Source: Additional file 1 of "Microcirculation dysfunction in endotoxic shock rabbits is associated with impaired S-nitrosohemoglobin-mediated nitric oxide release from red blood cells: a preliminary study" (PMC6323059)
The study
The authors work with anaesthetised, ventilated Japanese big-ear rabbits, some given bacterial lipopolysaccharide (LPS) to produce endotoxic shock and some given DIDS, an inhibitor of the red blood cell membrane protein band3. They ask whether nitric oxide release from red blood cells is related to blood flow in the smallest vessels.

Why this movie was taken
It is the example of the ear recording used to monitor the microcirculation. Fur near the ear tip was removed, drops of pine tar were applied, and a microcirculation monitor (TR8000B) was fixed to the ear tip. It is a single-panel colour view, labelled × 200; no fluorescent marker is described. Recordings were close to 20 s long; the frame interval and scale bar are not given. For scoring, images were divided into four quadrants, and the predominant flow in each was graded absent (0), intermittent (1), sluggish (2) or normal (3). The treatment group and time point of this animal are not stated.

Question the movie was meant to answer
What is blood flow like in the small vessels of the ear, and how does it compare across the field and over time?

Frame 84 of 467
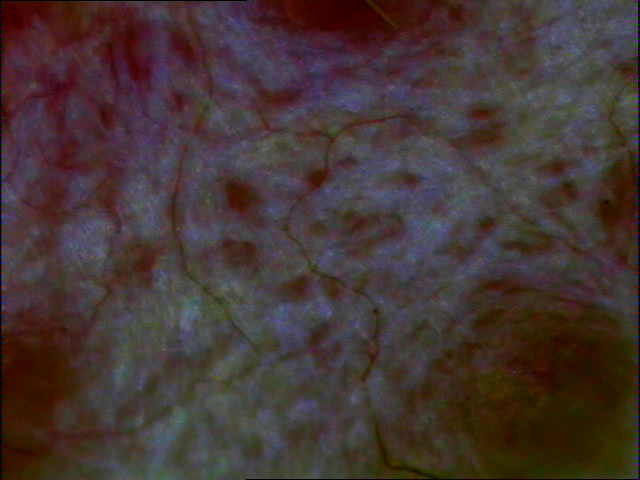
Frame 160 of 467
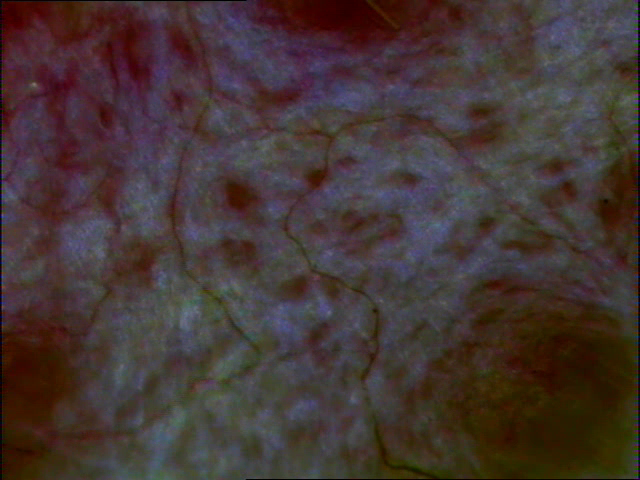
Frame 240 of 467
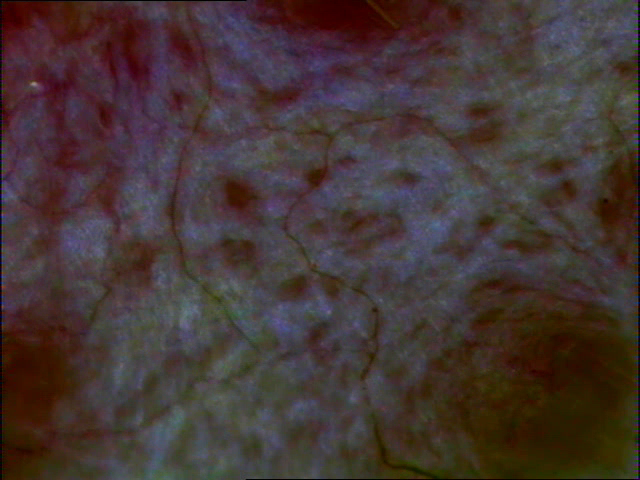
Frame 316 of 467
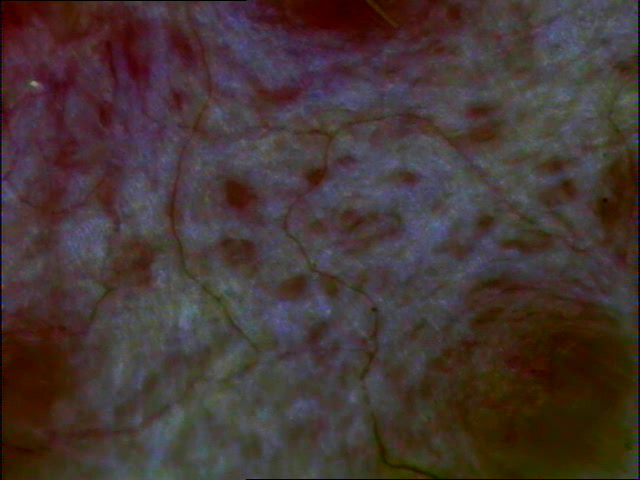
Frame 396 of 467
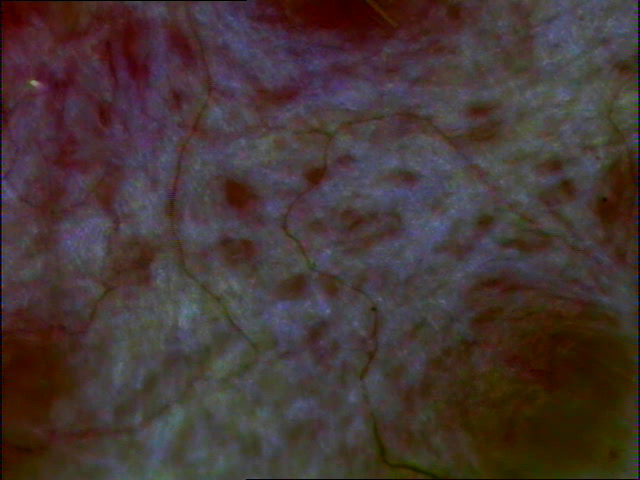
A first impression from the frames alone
Red cell gaps may follow a slow rhythm of about 46 frames, with the two routes offset in phase; this challenges the note that found no rhythm. The gap times logged in the notes include a near-regular run at the branch point: 79, 122, 166, 211, 258, 306, 349, 396 and 450, with intervals of 43 to 54 frames. From about frame 160 to 349 only one logged gap (281) falls outside the run. Folded on 46 frames, the large long-vessel gaps (90, 96, 153, 199, 319, 325, 373, 458, 462, plus a small one at 240) fall mostly in one part of the cycle, roughly 15 to 30 frames after the branch-point run, with 396 the exception. If the file spans 20 s, 46 frames is about 2 s, which is plausible for a mechanically ventilated rabbit. Ventilator-driven pressure swings, or a rhythm in a feeding arteriole, could therefore time the gaps while branch geometry decides which vessel receives them. I chose the period after seeing the times, about nine branch-point gaps lie outside the run, and the log omits small gaps, so this is a candidate and not a demonstrated rhythm.

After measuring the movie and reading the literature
Red cells alternate between two ear vessels
In one rabbit-ear video the large gaps in the red cell stream keep no clear beat, but the density of the stream in two sister vessels rises and falls weakly about every 43 frames in near-opposite phase (9 of 10 cycles), with no such beat seen in the vessel that feeds both; whether the ventilator drives it is untested.

What drives the beat cannot be tested here: there is no airway trace, stated frame rate, altered ventilator setting or second animal. The reader's own claim, large gaps on a 46-frame clock, fails the tests that could be run.

An upstream vessel divides into a long vessel and a cross branch, which divides again into a far limb and a winding vessel. Pale gaps in the red cell stream travel along them. All nine gaps on the reader's branch-point list have a detected counterpart within 3 frames, but the full set of 17 far-limb gaps is no more concentrated at 46 frames than shuffled intervals (p 0.32), nor are the reader's 11 long-vessel gaps (p 0.23). A gap rhythm loosened by about 10 frames would usually be missed.

The density of the stream behaves differently. Far limb, long vessel and winding vessel peak at 42.2, 43.5 and 42.8 frames, explaining 6-10% of variance. Far limb and long vessel together survive a search over all periods (p about 0.01); each alone is borderline. Relative peak height is not unusual on background paths; absolute amplitude is several times higher in vessels.

The phase offset holds. Far limb and long vessel have opposite sign in 9 of 10 cycles. The upstream vessel shows no consistent phase (0 of 10 cycles) and an amplitude of 0.02 grey, where an added wave of 0.1 was recovered. This suggests that the branch divides cells alternately, rather than passing on a beat in supplied density. Caution is needed: individual gaps are poorly visible upstream, the period was chosen from these data, and winding versus long opposes in only 7 of 10 cycles.

The source gives 35 breaths per minute, 42.9 frames at 25 frames per second. That match is attractive, but at 30 frames per second it fails. A self-sustained branch oscillation, as modelled in PMC9270315, would also fit. Apparent vessel width shows no 43-frame change in 4 of 4 segments, without a positive control.

Opposed fluctuations in daughter vessels are known (PMC6750893). What remains new is a candidate near-periodic, opposed pair in one ventilated rabbit ear. The source text and Figure 1 do not report it.

Verdict: gaps real, 46-frame gap clock unsupported, phase offset supported in one vessel pair, cause untested. The decisive experiment records at known frame rate with an airway trace while ventilator rate is stepped.

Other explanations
1. Self-sustained oscillation at the branch, unrelated to breathing (about 20%, inside the alternating-division reading). For: no beat upstream; models predict it (PMC9270315). Against: the match to the ventilator at 25 fps would be chance.
2. Chance in a short irregular record (about 25%). For: about 11 cycles; single-vessel p 0.03-0.06; relative peak height is not unusual on off-vessel paths (17%, 9% and 5% of 120 controls reach the vessel's). Against: joint p 0.007-0.013, cycle counts, absolute amplitude.
3. A rhythm of supply shared by all vessels, such as arteriolar vasomotion (about 10%). Against: opposite phase; no beat upstream; apparent width shows no 43-frame peak in 4 of 4 segments (p 0.26-0.72), but that width measure had no positive control and the feeding arteriole may be off screen.
4. Upstream beat hidden by blur or thickness (about 5%; would weaken the branch origin, not the beat).
5. Imaging artefact (about 5%): a 20-frame compression cycle exists, but peaks are at 42-43.5 and confined to vessels in absolute amplitude.
6. The reader's reading, large gaps on a 46-frame beat (under 5%).

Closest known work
Nearest opened: PMC6750893 (passages), brain capillary networks. Same: fluctuating flow, and negatively correlated daughter outflow velocities from alternating distribution of red cells at a branch. Different: mainly simulated velocities, brain, no stated external beat. Left as new: opposite-phase density waves near one period in two ear vessels of a ventilated rabbit, not seen upstream.
PMC9270315 (passages): modelled self-sustained oscillations in branching networks; says sustained oscillations were seen in vivo. Different: theory, no ventilator.
PMC1297625 (opening passages): ventilation-linked variation of pulse oximetry waveform and arterial pulse pressure in 22 patients. Same: ventilator rhythm reaches the periphery. Different: no single vessels.
PMC12822393 (searched): cortical microvascular pulsatility in mice; nothing useful on breathing returned.
PMC3330793 (not openable): title, cited in PMC6750893, reports respiration-dependent pulsatile flow in mouse cortical vessels; a lead only. The search was limited to 10 queries in open papers.

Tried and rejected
Gap-time tests at 46 and 42.86: not significant. Gap-only spectra: no 43-frame peak. Far-limb to long-vessel cross-correlation without fixing a period: not significant (p 0.16). Whole-field motion and brightness: no dominant 43-frame peak. Amplitude map: too noisy. Mean off-vessel pixel power has a faint bump at 43-45, unexplained. Red channel: no winding-vessel peak at 43. Half-by-half, far limb tops at 40 then 24 and long vessel at 41 then 81, so the period is not the top one in every half although phase holds. Downstream continuation: local p 0.006, global p 0.16. Width: nothing at 43. Positive control: injected gap rhythm recovered in 94-98% at jitter 0-3 frames, 70% at 6, 30% at 10, so a loose gap rhythm could be missed. Corrected from my first report: the joint peak was not already tested in a check, and the branch-corrected offset of 18 frames was wrong.

